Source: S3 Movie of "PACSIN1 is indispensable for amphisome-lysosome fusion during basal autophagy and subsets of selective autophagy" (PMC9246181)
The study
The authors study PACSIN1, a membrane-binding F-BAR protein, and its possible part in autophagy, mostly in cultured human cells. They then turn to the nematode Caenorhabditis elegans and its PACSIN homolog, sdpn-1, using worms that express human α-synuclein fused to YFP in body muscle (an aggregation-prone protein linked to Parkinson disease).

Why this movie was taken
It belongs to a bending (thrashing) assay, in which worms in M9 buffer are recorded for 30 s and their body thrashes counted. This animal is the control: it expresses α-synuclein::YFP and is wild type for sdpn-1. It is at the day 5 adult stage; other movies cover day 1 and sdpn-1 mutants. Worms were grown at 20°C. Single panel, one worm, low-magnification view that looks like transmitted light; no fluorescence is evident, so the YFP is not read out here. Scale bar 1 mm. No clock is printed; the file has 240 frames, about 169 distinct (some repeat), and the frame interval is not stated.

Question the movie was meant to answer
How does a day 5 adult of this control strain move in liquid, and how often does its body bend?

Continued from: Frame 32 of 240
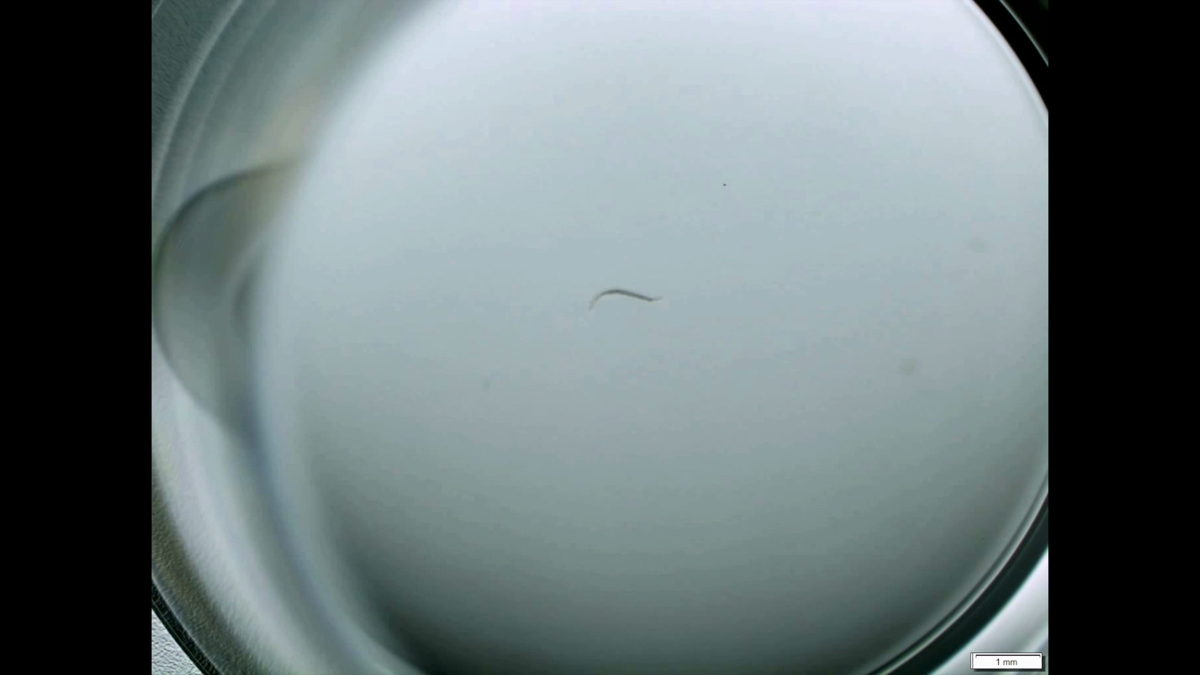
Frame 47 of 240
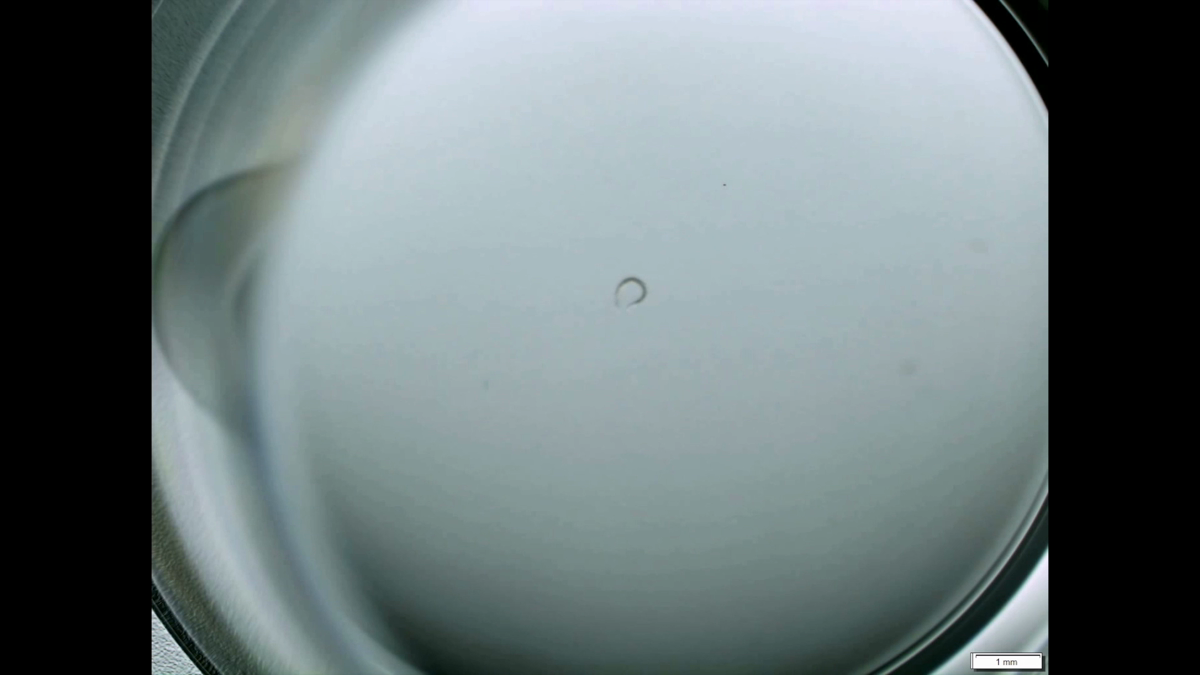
The worm completes its bend to the opposite side, then swings back into another deep coil on the original side, so its motor circuit is alternating but bending much further one way. The end that led the earlier reversals leads again: it curls into the opposite C by frame 35 and has hooked back at frame 36 while the rear stays fairly straight. The bend then spreads rearward until the body nearly closes into a loop, supporting a head-to-tail wave. Summed along the body, the bend is about 230° on this side against about 115° on the other.

The switch at frame 36 is a jump followed by repeated images, so its speed is unknown. The later tightening, over frames 41–47, is mostly real movement and takes about 0.75 s if the file spans 30 s. Muscle on this side therefore shortens deeply and progressively. The deep bend recurs on the same side, so a coil or turning bias is back in play. In other work, swimming wild-type worms curl more and bend more asymmetrically with age (PMC4102393), but this movie cannot separate age from α-synuclein or a ventral turning bias.

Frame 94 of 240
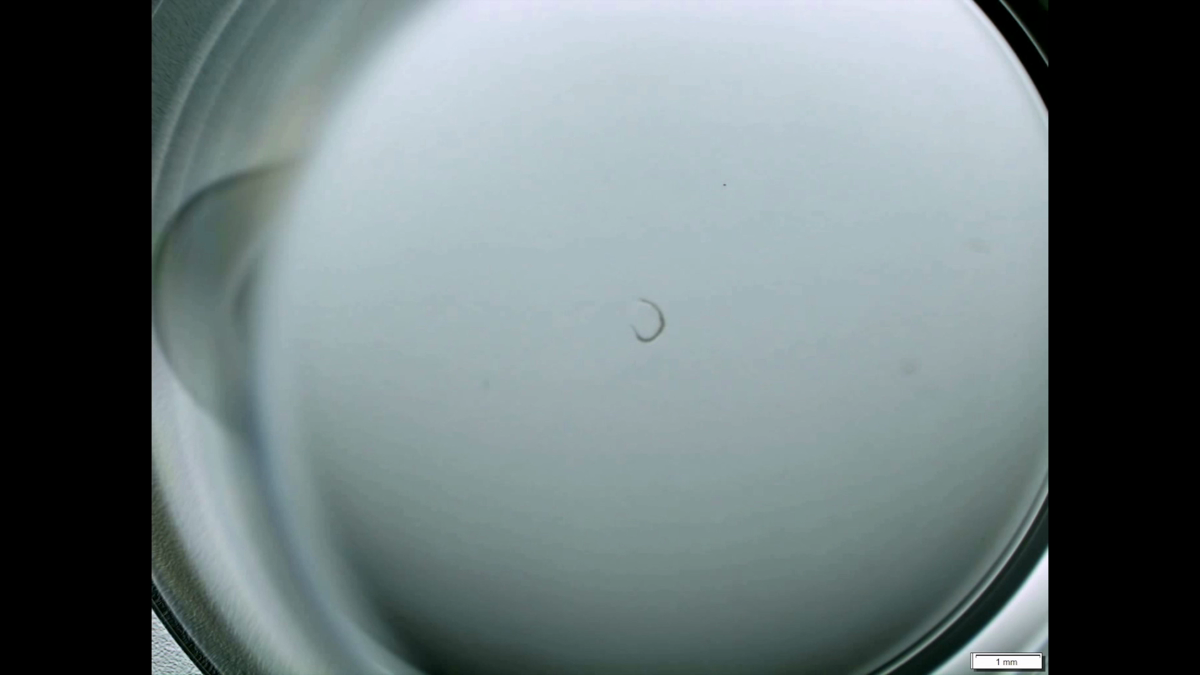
The worm is still alternating drive between its two sets of body-wall muscle, so the deep coil of frame 47 was released and the rhythm has not run down. Three more cycles follow: the body coils on the original side near frames 62, 79 and 94, with opposite bends near 53, 71 and 84. A cycle therefore takes about 16 frames, or 2 s if the file spans 30 s, much like the earlier cycles and slower than in typical young adults.

The same end leads the reversals: it swings out first, then hooks back while the opposite bend still occupies the rest of the body, as a wave from the probable head should. The strokes are strongly unequal. The body turns through about 215–240° in each coil but only about 45–80° in the opposite bends. A turning bias or early switching at the head could cause this; the stillness in frames 85–88 is only repeated images.

The worm has moved about 0.5 mm since frame 47, under half a body length, and mostly with the leading end in front. That fits slow forward swimming and supports calling this end the head. Age and α-synuclein effects remain inseparable here.

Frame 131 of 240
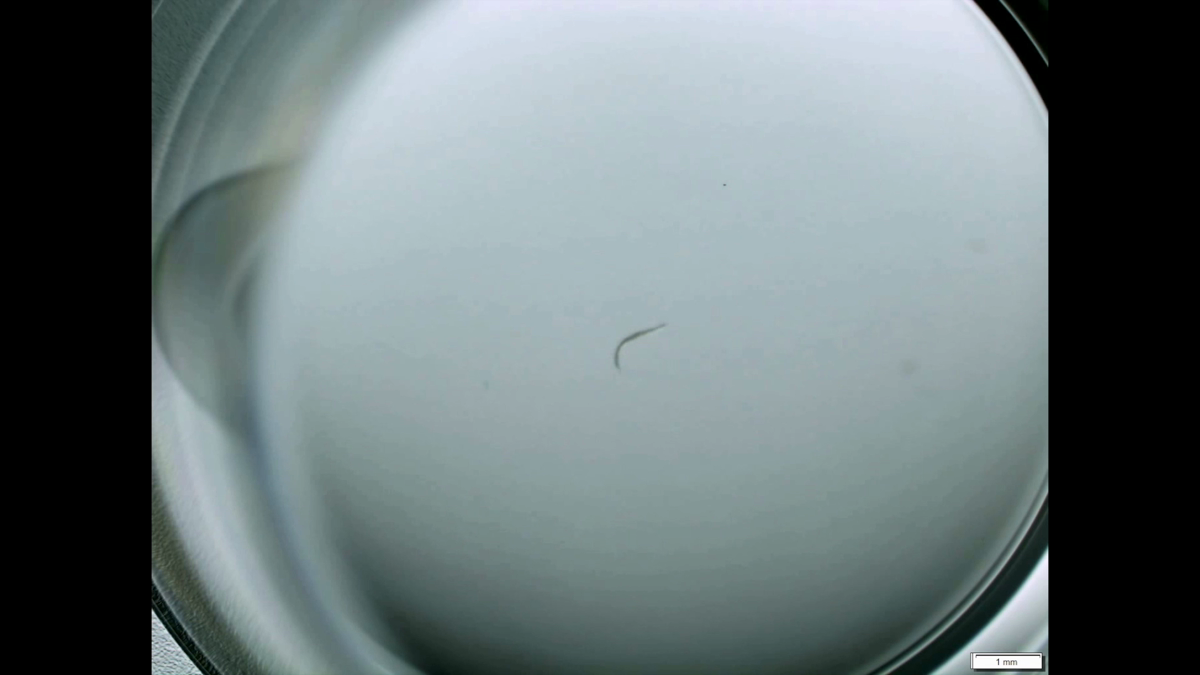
The worm is in much the same state as at frame 94: its motor circuit still alternates drive at a similar pace, with no sign of fatigue. Opposite bends peak near frames 102, 117 and 131. A full cycle is therefore about 15 frames, or 1.9 s if the file spans 30 s. At frame 119 the opposite bend sits in the rear half while the leading tip has already turned back; at frame 131 the next opposite bend has only reached the leading half, as expected if each bend starts at the head and moves rearward.

The two strokes are closer in depth than before: the first two opposite bends reach about 120°, against about 165–200° on the original side. The bias toward one side has thus weakened but not gone. The C held over frames 120–124 is made of repeated images, so it does not show late switching at the head. Where images are fresh, at frames 127–131, the C opens from the leading end and reverses within about 0.5 s.

The worm has moved about a third of a body length, and its course is curving toward the side of the deeper bends, as uneven strokes would make it do. Ageing, α-synuclein load or a turning bias fit this equally well.

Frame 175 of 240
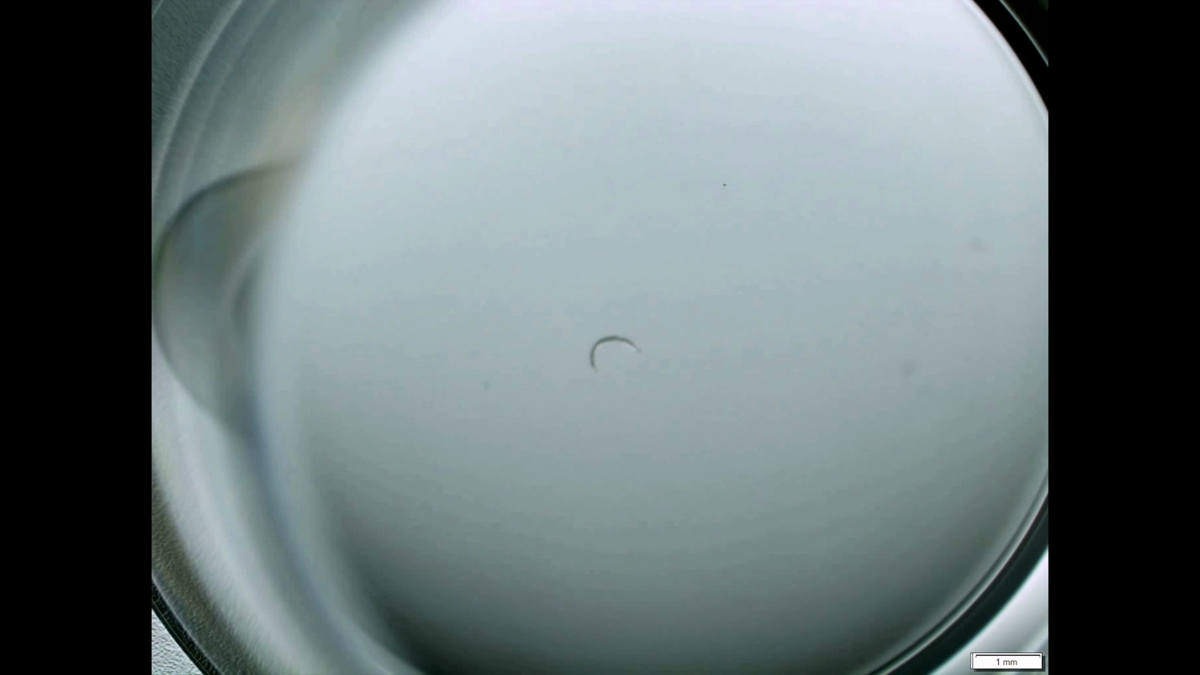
The worm keeps up the same alternating rhythm, so its motor circuit shows no sign of running down this far into the recording. Bends to the side seen at frame 175 peak near frames 145, 162 and 176. A full cycle is therefore about 14–16 frames, or 1.8–2.0 s if the file spans 30 s, about as fast as before or slightly faster.

The probable head end again leads the reversals, passing each new bend rearward through an S before the whole body curves the other way. Frames 169–172 repeat one image, so they show no real hold. Over the fresh images that follow, the body straightens and reverses within about three frames, or 0.4 s. Such switching suggests preserved muscle contraction and relaxation.

Bends to this side now reach about 125–140°, and those to the original side, in the sampled images, about 110–180°. My earlier claim that strokes to this side are shallower therefore no longer holds for every cycle, and a fixed one-sided weakness is unlikely. The worm has moved about a third of a body length, mostly head-first.

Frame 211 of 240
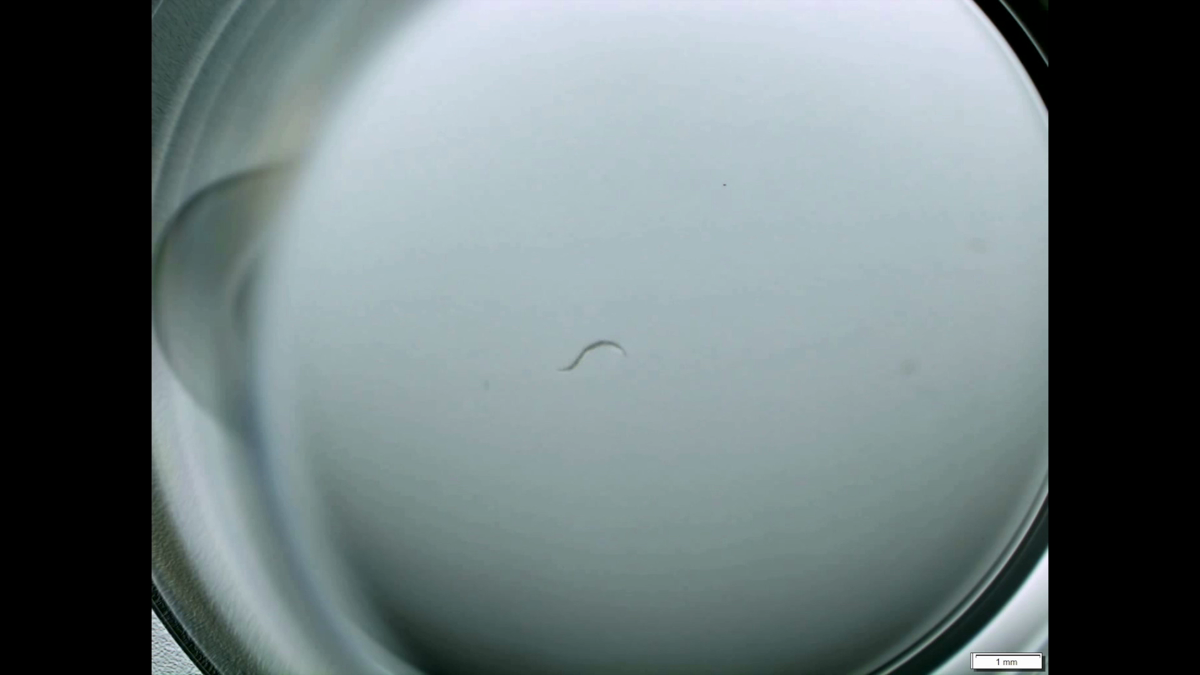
The motor circuit is still alternating drive between the two sides at its earlier pace, so the worm shows no fatigue as the recording nears its end. Original-side bends peak near frames 187 and 202, opposite ones near 177, 194 and 209. A full cycle is therefore about 16 frames, or 2 s if the file spans 30 s. At that pace the assay would contain about 15 cycles, or 30 single bends.

The same probable head end leads the reversals and the rear follows, which again fits a head-to-tail wave. At frame 199 a bend fills the leading half while the rear trails almost straight, and by frame 211 the leading tip has turned back after a full opposite bend. One side tightens gradually over frames 199–203. The reversal at frame 204 is a jump with moments missing, but frames 189–191, which are fresh images, show a C opening and reversing in about 0.25 s, so muscle still shortens and relaxes quickly.

The original side still bends more deeply, about 155–205° against up to about 135°, so the strokes remain unequal though less so than early on. The worm has moved only about a quarter of a body length since frame 175.

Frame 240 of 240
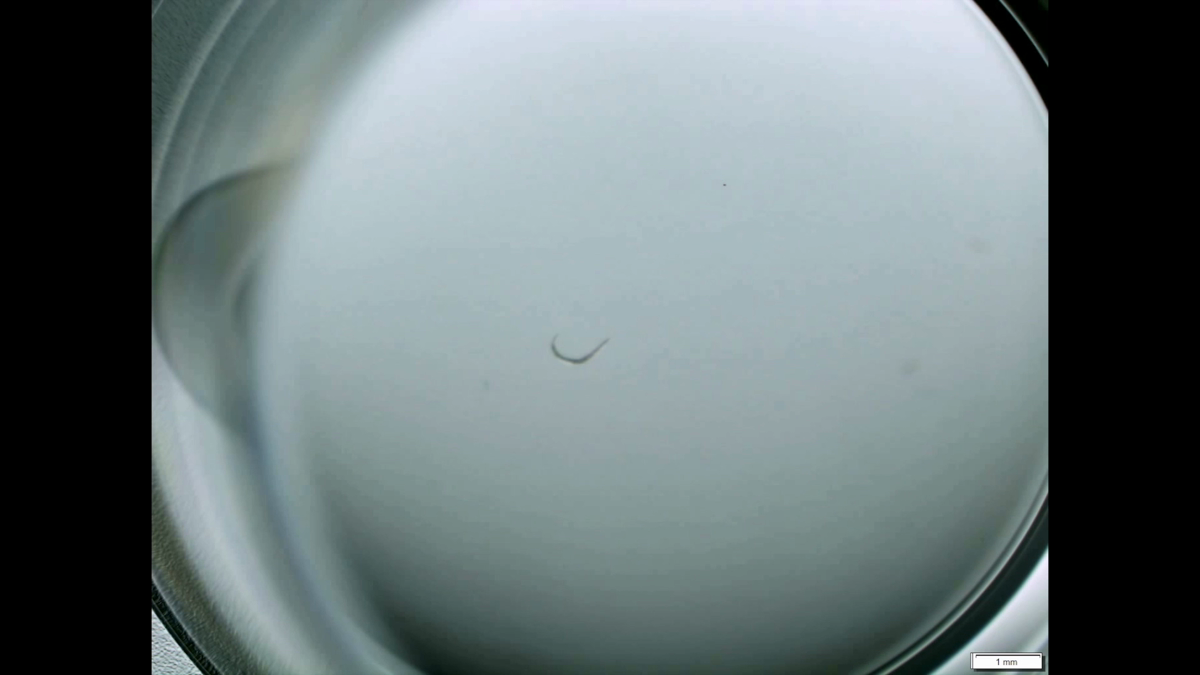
The motor circuit is still alternating drive between the two sides as the recording ends, and the worm shows no sign of tiring. It bends deeply to the original side near frames 216 and 233, and to the opposite side near 226 and 238. These last cycles take about 12–15 frames, or 1.5–1.9 s if the file spans 30 s, so the pace has if anything quickened slightly.

The probable head end leads throughout. After frame 233 it swings out, the body passes through nearly straight at frame 235, and the opposite bend deepens by frame 239. These are mostly fresh images, so the quick opening is real and argues against rigid or slow-relaxing muscle. By frame 240 the leading end has hooked back while the rear stays fairly straight, again fitting a head-to-tail wave, but that final reversal is a jump and its speed means little. Frames 228–232 repeat one image, so they do not show that the C lasts longer.

This control therefore keeps a functional, somewhat slow rhythm and swims slowly head-first, with little net travel. Whether age or α-synuclein slows it needs the comparison animals.

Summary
Swimming arises from cholinergic excitation of body-wall muscle on one side and GABAergic relaxation of the other, with stretch feedback probably relaying each bend along the body. Muscle works against the cuticle and internal pressure. This worm goes from a shallow S (frame 1, 0 s) to a deep C (frame 11, about 1.3 s if 240 frames span 30 s), coils again near frames 47 (5.8 s), 62 and 79, and still alternates bends at frames 94 (11.6 s) and 240 (30 s). Bends start at one end and travel rearward, and the body's slow progress is mostly with that end in front, so it is very probably the head. The worm shows no fatigue and ends about 1.0 mm from its start, under one body length.

The still moments are not behaviour. About every 12 frames the image jumps and then repeats for four frames, and the companion movies repeat on the same schedule. I therefore withdraw sustained contraction and late switching as explanations for the pauses, and the one-frame reversals at frames 12, 36, 48, 204 and 240 are not evidence of fast relaxation. Reversals between jumps, such as frames 29–31, 189–191 and 233–236, still show muscle opening quickly.

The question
The movie answers this well for one animal, apart from absolute time. This day 5 control makes alternating, often deep C-shaped bends passed from head to tail, and continues to the end (frames 5–47, 94, 119–131, 163–175, 199–211, 228–240). It completes about 15 cycles, or 30 single bends, in the file, at about 16 frames per cycle (roughly 2 s, 0.5 cycles per second if the file spans 30 s). The bend moves at much the same pace between the jumps, about 15 frames per cycle, so few or no cycles are likely to be lost. The day 1 control in the companion movie bends faster, about 9–10 frames per cycle, and the day 5 sdpn-1 mutant more slowly and irregularly. These are single animals, so they cannot establish an effect of age or sdpn-1, and no animal here lacks α-synuclein.

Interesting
First, the worm coils deeply on one side early on, turning through up to about 240° against 45–115° the other way; later strokes are more equal and slightly faster (about 17 frames per cycle before frame 47, about 13 at the end). This could be adjustment to liquid, a ventral turning bias or age-related curling; in other work, curling and asymmetry rise with age in wild-type swimmers while wave rate falls (PMC4102393). The trend is clear in this animal, the cause a guess. Curvature measured at a known frame rate, with the vulva marking the ventral side, in day 1 and day 5 worms with and without α-synuclein, would test it.

Second, the rear half bends over a range roughly a fifth to a quarter smaller than the front. Posterior drive or muscle may be weaker, or the wave may normally fade toward the tail. Confidence is moderate. Regional calcium imaging of muscle, combined with mapping of YFP inclusions, could separate neural from muscle causes.

Third, sustained bending gives little net travel partly because the course is curved. The worm covers about 2.3 mm along its path but turns back on itself, always toward the side of its deeper bends. Uneven strokes probably steer it, though a weak wave could also limit propulsion. The curved course is clear; its cause is a guess. Tracking path curvature against bend asymmetry in many worms would test it.

